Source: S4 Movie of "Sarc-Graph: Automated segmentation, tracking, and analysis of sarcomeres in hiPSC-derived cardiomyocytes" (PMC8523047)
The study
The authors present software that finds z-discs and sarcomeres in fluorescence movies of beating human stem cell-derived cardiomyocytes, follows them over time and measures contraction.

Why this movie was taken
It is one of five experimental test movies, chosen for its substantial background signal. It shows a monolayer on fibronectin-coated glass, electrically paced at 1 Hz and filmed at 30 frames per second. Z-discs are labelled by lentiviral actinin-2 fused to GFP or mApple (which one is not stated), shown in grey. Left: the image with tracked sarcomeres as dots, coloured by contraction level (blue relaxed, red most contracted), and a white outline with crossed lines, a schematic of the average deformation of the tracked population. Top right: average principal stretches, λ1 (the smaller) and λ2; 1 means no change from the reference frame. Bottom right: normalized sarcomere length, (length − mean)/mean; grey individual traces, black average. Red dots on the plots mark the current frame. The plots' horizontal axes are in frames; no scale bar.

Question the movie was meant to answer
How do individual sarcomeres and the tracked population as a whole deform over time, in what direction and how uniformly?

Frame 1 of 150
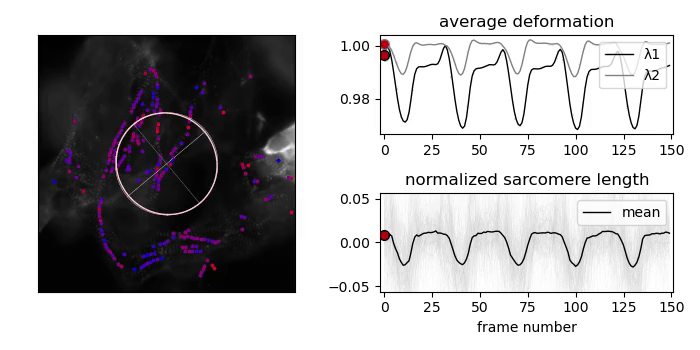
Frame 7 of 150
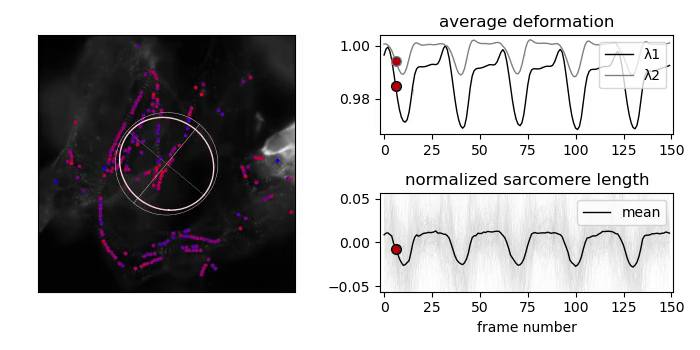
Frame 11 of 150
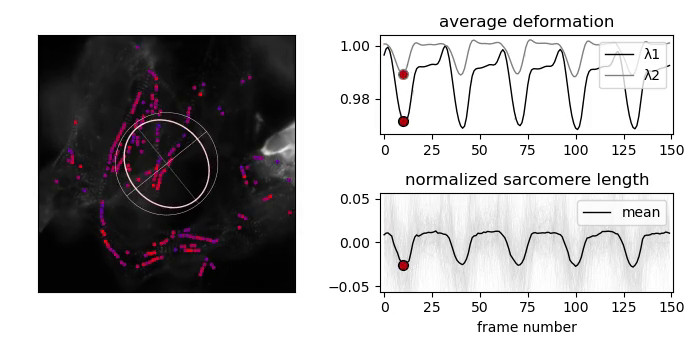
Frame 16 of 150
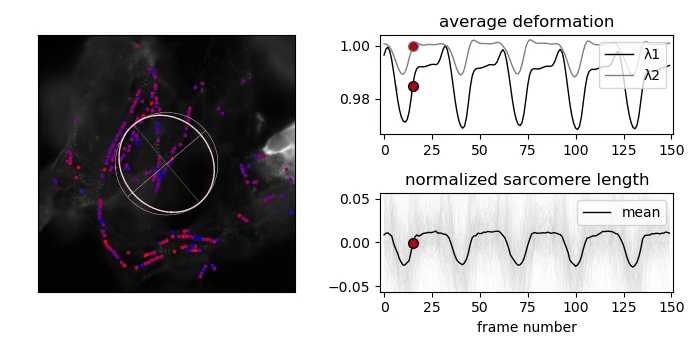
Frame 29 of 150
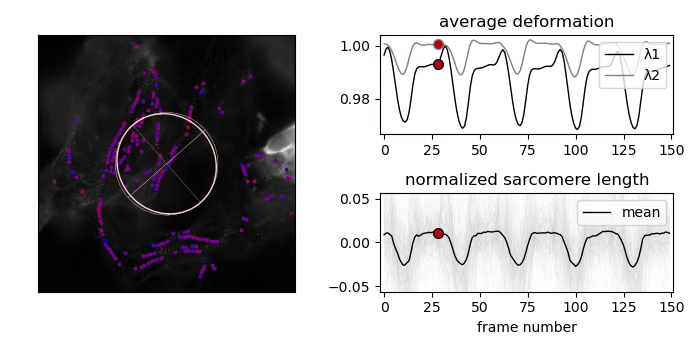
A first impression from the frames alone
The bundle stretched first shortens late, becomes among the most shortened, and releases last. Seen in frames: the left bundle is long at onset (frames 5, 35, 64, 94, 124), strongly shortened at or after peak (11, 43, 71, 103, 131), and still short when most others have let go (16, 46, 77, 107, 137). Established: in dyssynchronously activated hearts, late regions are pre-stretched and then shorten more, and stretch raises force through length-dependent activation. Inference: a similar pattern may occur here within a few cells, with pre-stretch adding to the bundle's later force. A delayed activation cycle fits better than slow relaxation alone, but late release elsewhere shows timing shift is not the full explanation.

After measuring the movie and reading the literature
Muscle strand pulled long, then shortens most
In all five beats of this one heart-cell movie, one small muscle strand is first pulled about 7% longer than its resting length, then on average shortens the most and lets go last of nine regions compared, but nothing in the movie shows that the pull causes the strong shortening.

The deciding tests, calcium or voltage timing, force and an imposed stretch, cannot be run on this movie. The one test of the proposed mechanism that could be run came out against it. What follows is one bundle in one movie.

In this paced sheet of human heart muscle cells, the left part of the lower crosswise bundle lengthens at the start of all five beats, to 6.75 ± 0.97 points above its rest. It then shortens to 7.55 ± 0.25 points below rest, against 4.1 for the population, and is half released at frame 18.0, against 15.3. Of nine regions it is the longest at frames 3 and 5 and the shortest from frame 9 to 18 at every frame ranked. Single places are less clear-cut: all 7 in the bundle are pre-stretched by over 4 points, but so are 7 of 87 outside, and about ten places outside release as late.

The motion is real. Away from the dots, the bundle's left end moves left and down by 2 to 2.5 pixels while striations at its right end move right by 1 pixel. The lower dot row gives +8%, then -7% end to end; the upper row does not show the stretch this way.

The first reader inferred delayed activation with pre-stretch adding force. Timing supports this only in part. The right-hand area and the centre shorten first, so the bundle lengthens while others already contract. But it starts to shorten at frame 5.2, together with the upper and vertical bundles; it looks late mainly because it starts long. It then stays short longer than most, although the left periphery does so too without pre-stretch. I prefer force imbalance between linked cells on stiff glass, at about even odds. Delay remains possible, and what pulls the left end cannot be seen.

Places stretched more did not shorten more: rank correlation between separate beats is -0.26 over 83 places and -0.45 without the bundle. Only E3, with 17 places, gives a positive value. An effect on force is not excluded.

No clear counterpart appears in the four other movies, which are poorly matched controls.

The paper says sarcomeres are out of sync and pools all traces in Fig 8, but never singles out this bundle. The kind of event is known: uneven contraction with stretched neighbours in monolayers on glass, sarcomeres pulling each other long, and pre-stretch before strong shortening in paced hearts. What is left as new is a clean small-scale example.

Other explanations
1. Delayed activation of the bundle (the first reader's choice), about 30%. For: stretched first, crosses rest late, half-releases about 2.7 frames (90 ms) after the population, and starts to shorten about 3 frames after the centre and right-hand area. Against: it starts with the upper and vertical bundles; a time shift fits only partly (best r 0.85 to upper at 2.4 frames, 0.88 to population at 2.1, 0.76 to right at 1.5; but 0.90 to the vertical bundle at 0.7); the right bundle starts as late without pre-stretch and releases early; field pacing should excite a field about 77 µm wide almost together (field width from the scale bar; the rest established knowledge).
2. Pre-stretch itself adds force by length-dependent activation (can join either), about 10% as a detectable cause here. For: the bundle has both features. The test came out against it: across 83 places, pre-stretch in odd beats goes with less shortening in even beats (rank r -0.26; -0.45 in the 76 places without the bundle; -0.28 after allowing for onset), -0.61 within the 7 places of the bundle (not significant); the link to late release (r 0.26) falls to 0.12 after allowing for onset. Upper-pole places with equal pre-stretch release early (frames 10.5-15.9). Cross-beat r is -0.29 in E1 and E5, -0.17 in E2, but +0.32 in E3. Limits: neighbouring places are not independent, and force could rise without more shortening.
3. Tracking, colour or focus artefact, under 5%: against it, bare-image motion, the lower row's length and five repeats; for it, the upper row's end-to-end length does not show the stretch.

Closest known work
Nearest: PMC9299844 (opened): hiPSC cardiomyocyte monolayers on glass or plastic show multiphasic, regionally varied contraction although action potentials are identical; in its model, cells with more calcium shorten while neighbours and their sarcomeres are stretched. Same: cell type, stiff substrate, neighbour stretch. Differs: measured by motion, and the passages read have no bundle followed by its sarcomeres that is stretched, then shortens most and releases late. What is left as new is only that sarcomere-level description, in one bundle of one movie.
PMC13574337 (opened): single sarcomeres in hiPSC cardiomyocytes lengthen beyond rest in a tug-of-war, largely stochastic. Differs: within a myofibril and varying between beats; here a bundle repeats it in 5 of 5 beats.
PMC4512705 (opened): paced canine hearts and simulation; late regions are pre-stretched, then shorten more, explained by Frank-Starling. Same pattern, organ scale, known activation times.
PMC7043779 (opened): regional pre-stretch from atrial contraction correlates with systolic shortening in pigs, opposite in sign to the test here.
PMC8828044 (opened): asymmetric pacing of engineered heart tissue; the passages read have no regional pre-stretch.
PMC6485312 (SarcTrack): seen in search only.

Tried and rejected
Single-dot linking kept only 10 of 161 dots in over 90% of frames, so fixed regions and 6 px places were used. A point-matching fit and a first cross-movie run returned no output. A second cross-movie run picked a 60-frame period for E4, so its E4 result was discarded and the test rerun with period 30 as a working positive control. End-to-end lengths of shorter dot rows jumped when dots merged or crossed the window; of the left bundle's rows only the lower one is smooth. Timing of the upper vertical and small lower-right regions was too noisy to use. The dense flow map was noisy in dark areas and under the circle and served only as a rough picture.

